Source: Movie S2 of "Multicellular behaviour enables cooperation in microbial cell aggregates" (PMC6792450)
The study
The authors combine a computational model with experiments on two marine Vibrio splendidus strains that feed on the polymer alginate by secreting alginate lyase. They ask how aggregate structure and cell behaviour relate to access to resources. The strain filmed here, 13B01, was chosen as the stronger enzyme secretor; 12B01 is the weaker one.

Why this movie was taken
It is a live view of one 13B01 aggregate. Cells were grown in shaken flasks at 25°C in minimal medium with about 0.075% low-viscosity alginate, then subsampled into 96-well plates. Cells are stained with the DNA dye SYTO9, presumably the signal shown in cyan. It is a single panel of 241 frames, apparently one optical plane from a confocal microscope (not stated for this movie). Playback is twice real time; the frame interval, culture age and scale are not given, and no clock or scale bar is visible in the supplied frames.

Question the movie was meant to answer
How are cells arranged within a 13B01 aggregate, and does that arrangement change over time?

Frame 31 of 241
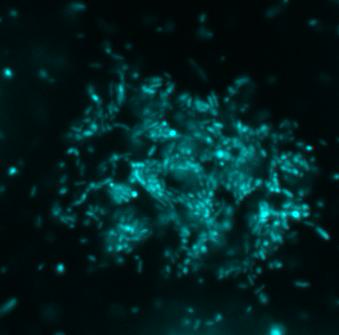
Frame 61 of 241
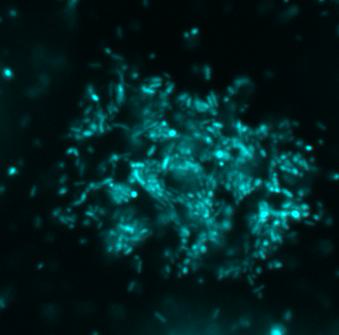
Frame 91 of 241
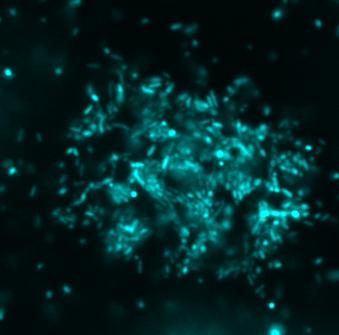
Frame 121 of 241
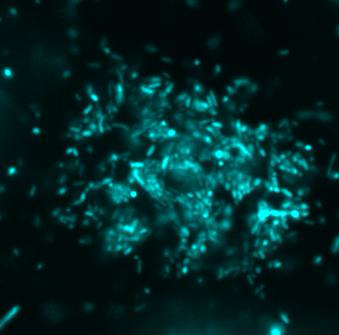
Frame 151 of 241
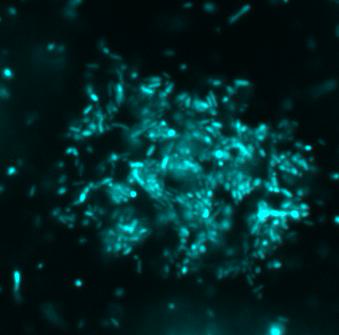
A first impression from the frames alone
Single attached cells switch abruptly and lastingly to high SYTO9 signal without moving. Frames: individual cells brighten within a few frames in places that often already held a dim cell, then stay bright; neighbours stay in place. The rises are mostly one-way, unlike the up-and-down signal of pivoting cells. Established knowledge: dead Gram-negative cells can stain much more strongly with SYTO9 than live ones (source cited in the notes). Inference: envelopes may fail one cell at a time, through dye or light damage, starvation, phage or contact-dependent killing. If natural, lysis could release enzyme, DNA and nutrients to fixed neighbours. The background does not mention it.

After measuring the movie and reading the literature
Single bacteria in clumps suddenly stain brighter
In one loose clump of an alginate-eating marine bacterium, at least 14 cells that stayed in place took on more DNA-dye signal within tens of frames, at different times and without going back; the dye barrier of each cell probably changed, but whether the cells died, and whether dye or light caused it, was not tested.

The deciding tests for cause (propidium iodide, membrane potential, light dose, z-stack) cannot be run on these files. What follows separates what is seen from what is inferred.

Seen: single cells in the 13B01 aggregate brighten and stay bright. A strict test finds 38 lasting rises and no lasting falls in S2. Of 21 separate rises of at least 25 grey levels, 15 occurred where a cell was already visible, and in 14 of them the cell moved less than one pixel while its surroundings kept their pattern. Those 14 are the firm core. In 6 of 21 no cell could be seen beforehand, and coming into focus is possible. The rise usually takes about 14 frames, so it is less abrupt than first described, and events before frame 34 are poorly tested.

There is a slower process too. Aggregate brightness climbs by about a third, quiet cells by about 10%, and swimming cells also brighten. The dye was apparently still loading, and events are commonest early.

S1 is the parent recording (template correlation 0.96). It gives 385 rises and 11 falls, with 123 isolated candidates outside the crop, but some are moving, arriving or refocusing cells, and it is not an independent sample. The two 12B01 movies show none. Added 40-grey steps would have been found there, but 25-grey steps mostly would not in S3; cells are packed, and age and exposure may differ. I make no strain claim.

Inferred: these cells probably stop excluding SYTO9. Dead Gram-negative cells are known to stain much more with it, and staggered single-cell dye entry is known under photodynamic stress. Loss of energy or export in a living cell would look the same, so death is unproven. Lysis is not supported: the signal remains. Light could contribute, as imaging raises lysis elsewhere, but the rate does not grow with exposure, and 450 nm light gave unclear leakage in another species. Synchrony in S1 is broad rather than contact-range and absent in S2, so spread between neighbours is not supported.

The passages and figures opened do not report it. Figure 3b shows this aggregate as a still; the supplement treats intensity as cell density, which these cells show can change without cell number changing. What is new is modest: the time course of single-cell SYTO9 steps in one recording of one strain.

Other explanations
1) Tilt, focus or arrival. For: 6 of 21 had no visible cell before; 0.60 NA sectioning is poor; S1 has 11 downward events, 58 events in synchronous groups, one clump near frame 175, and visibly moving or arriving cells in some S1 patches. Against: 0 of 38 down in S2; neighbours unchanged; 14 of 21 fixed. A one-way settling into the plane is not fully excluded without a z-stack. About 0.2 as the main cause in S2.
2) Gradual dye loading alone. For: quiet cells rise 1.10x (S2) and 1.13x (S1), moving cells in S1 71 to 87, and events are commonest early (S2 strict 9, 13, 5, 2, 3, 3 per 30 frames). Against: flat baselines before late jumps. About 0.07 alone.
3) Light or dye damage versus natural failure: isolated S1 events 56, 31, 33, 25, 30, 26 per 30 frames do not accelerate with exposure, which speaks against a simple dose threshold, but sensitive cells may be used up first. Unresolved.
4) Contact killing or phage spread: S1 pairs 1-3 um apart are synchronous in 0.30-0.34 versus 0.16 expected, but still 0.21 at 10-20 um; S2 shows no excess in the 1-20 um bins. Not supported; not excluded.
5) Display or lamp change: would move neighbours together; not seen.

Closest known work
PMC4337318 (opened) is nearest for the dye: dead Gram-negative cells stain far more with SYTO9; population and still-image data, no transition in a single living cell.
PMC13628624 (opened) is nearest for the trace: staggered sigmoid dye entry in single E. coli and S. aureus; but propidium iodide, added photosensitiser, minutes to hours.
What is left as new: the time course of single SYTO9 steps in fixed cells of one 13B01 recording.
PMC4834629 (opened): P. aeruginosa explosive lysis, more frequent under fluorescence imaging; there cells round up and explode, here they persist.
PMC8005082 (opened): 450 nm light kills P. fluorescens, membrane leakage unclear; bulk, high dose.
PMC7494787 (opened): SYTO9 in bulk; staining time had no significant effect.
Abstract only: PMC4243816 (SYTO9 inhibits growth), PMC5068139 (405 nm membrane damage).

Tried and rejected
Contact-dependent spread and rising hazard with light exposure: not supported. Step frequency against crowding in S1 (0.015 to 0.20): not interpreted, detection is biased to bright fixed peaks. Strain difference: not claimed. Controls: added steps of 40 grey are found in 106/107 (S2), 139/140 (S4), 88/91 (S3) traces; of 25 grey in 96/107, 114/140 and only 7/91, so S3 (48 frames) cannot exclude small steps, and these are steps added to traces, not to unresolved packed cells. Strict-test recovery in S1 was 95-117 of 200 with 21 already positive before injection; in S2 164-176 of 200 with 34 already positive. First strict script returned nothing and was replaced.

